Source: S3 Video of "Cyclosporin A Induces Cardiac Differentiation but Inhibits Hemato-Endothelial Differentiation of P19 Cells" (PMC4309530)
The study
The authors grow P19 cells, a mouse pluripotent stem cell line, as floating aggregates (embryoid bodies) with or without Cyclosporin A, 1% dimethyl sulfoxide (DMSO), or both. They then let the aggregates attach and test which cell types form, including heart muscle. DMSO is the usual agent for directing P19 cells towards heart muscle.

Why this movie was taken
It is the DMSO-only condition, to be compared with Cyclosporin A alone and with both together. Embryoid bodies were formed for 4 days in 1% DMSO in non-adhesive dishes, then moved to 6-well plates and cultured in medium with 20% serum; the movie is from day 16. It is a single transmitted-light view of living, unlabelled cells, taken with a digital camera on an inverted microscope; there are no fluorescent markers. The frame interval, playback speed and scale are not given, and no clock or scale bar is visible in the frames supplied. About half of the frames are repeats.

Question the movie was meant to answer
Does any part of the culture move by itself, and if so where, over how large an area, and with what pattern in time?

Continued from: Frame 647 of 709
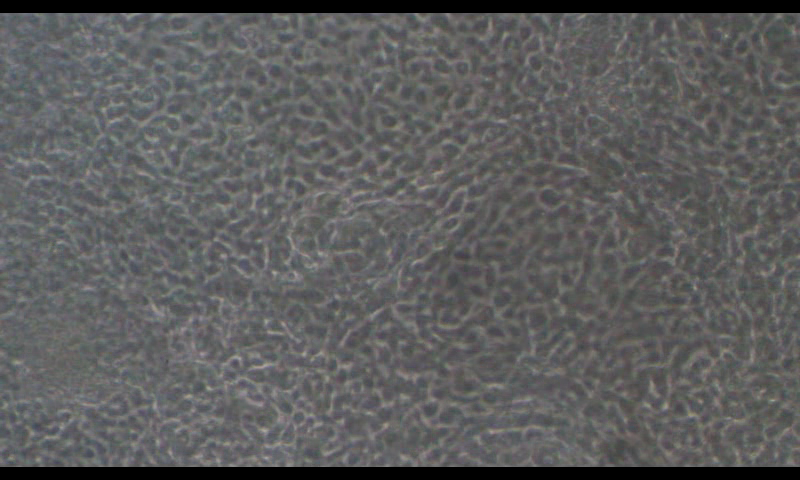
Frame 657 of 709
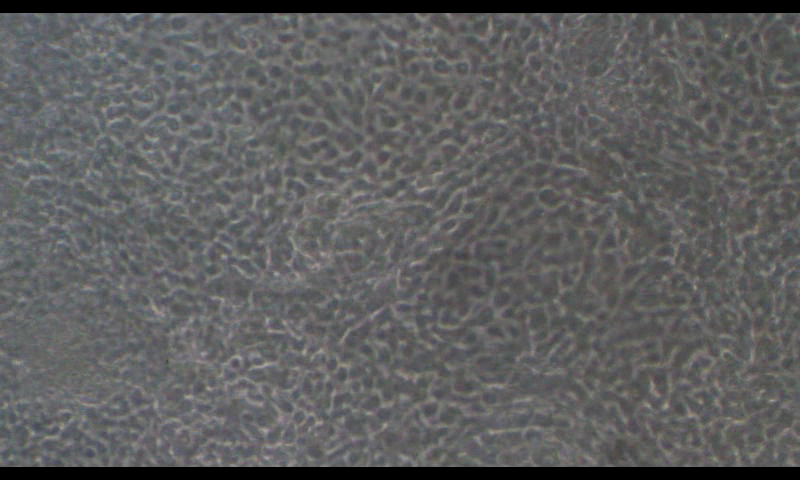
The whorl rests, then contracts at the same site in the last step, 22 frames after the previous beat and right on the established rhythm. Its cells hold their relaxed shape for most of the interval. Then the branched left border shifts inward, the short inner border shortens and dims, the curved outlines above crowd, and the small rounded cell below loses its crisp ring. The oblique border moves only slightly. The whole view softens again, which may exaggerate the change, and recoil is not yet visible.

The distant area beyond the dark, crowded cells has barely moved in this image, although the whorl is already strongly shortened. Excitation has therefore probably reached the whorl first and is only now arriving at the second group. Calcium release has probably restarted cross-bridge cycling in the whorl after a diastole of normal length.

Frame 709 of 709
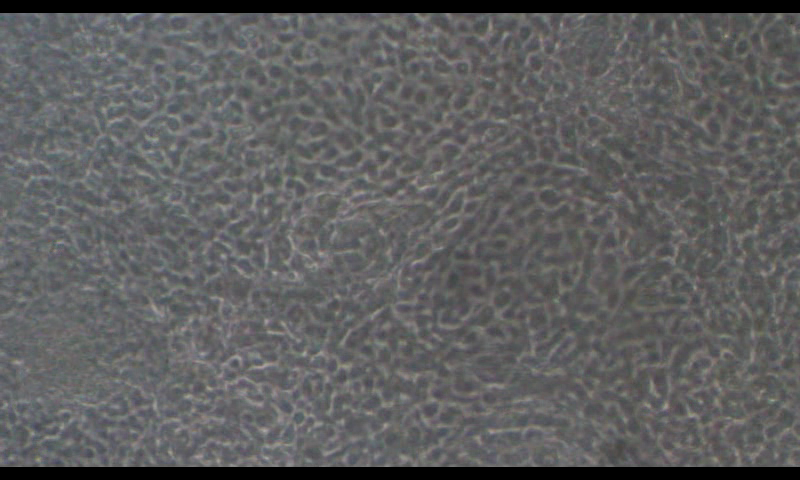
The whorl relaxes and then beats twice more, at frames 681 and 705, before the movie ends; the final view catches it nearly back at rest. Both contractions repeat the earlier course. The left border and the small rounded cell move inward, the elongated cells on the opposite edge come to meet them, the paired processes are tugged up, and the shape recovers within a few frames. The gaps are 24 frames each.

The distant area follows in both beats. Excitation therefore still reaches both groups at the end, and the cells between them still do not visibly shorten.

Overall, the whorl contracts 32 times at a mean interval of about 22.3 frames, with no skipped beat and no lasting contracture. This is strong evidence for spontaneously beating, electrically coupled heart muscle in the DMSO culture, although no marker confirms the cells' identity. The rate in beats per minute depends on a frame interval that is not given, and one field cannot show how efficiently DMSO produced such cells.

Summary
The P19 culture contains tissue that beats by itself, regularly and throughout the movie. The main site is the whorl bounded by elongated cells near the centre. The first contraction is at frame 15 and the last at 705; there are 32, 20 to 24 frames apart, with a mean of about 22.3. At each, the whorl's opposite edges and the cells above and below are drawn toward a point inside it within about two frames. The shape mostly recovers in the next two to four, and the cells rest for roughly three-quarters of the cycle. A second area, beyond the dark, crowded cells beside the whorl, moves at the same rhythm together with elongated cells arching above those crowded cells.

The likely mechanism, inferred from other cardiomyocytes, is spontaneous depolarisation, calcium release and sarcomere shortening, spread through gap junctions. Calcium removal then lets cross-bridges detach, and stretched neighbours probably restore the shape. Calcium, voltage and cell identity were not seen. The view softens at each beat, even where nothing moves, but the movement is local and converging, so a focus change does not explain it.

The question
Yes, part of the culture moves by itself. In the stronger beats about a third of the field shifts measurably, strongest in and just around the whorl and weaker in the distant area, while the cells far to the left of the whorl and the dark, crowded cells between the two sites stay almost still. Some of the moving cells are probably passive and merely tugged. Without a scale bar no true area can be given.

The pattern is regular, with no skipped beat: the mean interval is about 22.6 frames in the first ten intervals, 21.8 in the next ten and 22.4 in the last. The spread of 20 to 24 is close to the two-frame sampling step. If the file plays at 30 frames per second in real time, which is not stated, this would be about 81 beats per minute, near the 66 to 73 reported for P19CL6-derived cardiomyocytes (PMC7096375). The movie alone cannot compare DMSO with the other conditions.

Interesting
1. Both sites keep one rhythm through 32 beats. One dominant pacemaker region probably captures both, since independent pacemakers should drift apart. Confidence is fairly high for the shared rhythm, moderate for its cause. Voltage or calcium imaging would locate the pacemaker, and cutting the tissue between the sites should let their rhythms separate.

2. The distant area tends to move later than the whorl. In 10 of 32 beats it starts one image later, and in none earlier. This fits conduction from the whorl side, but slower contraction there could contribute. Confidence is moderate for the order; the delay is below the image spacing, so no speed can be given. Fast calcium imaging would measure it.

3. Cells between the two sites hardly move, yet excitation appears to pass. They may conduct without shortening, or the impulse may go around through the elongated cells above. Confidence is low. Staining for connexin 43, cardiac troponin T and vimentin after filming would separate these, and blebbistatin, which blocks myosin, should stop the movement while leaving the calcium waves.

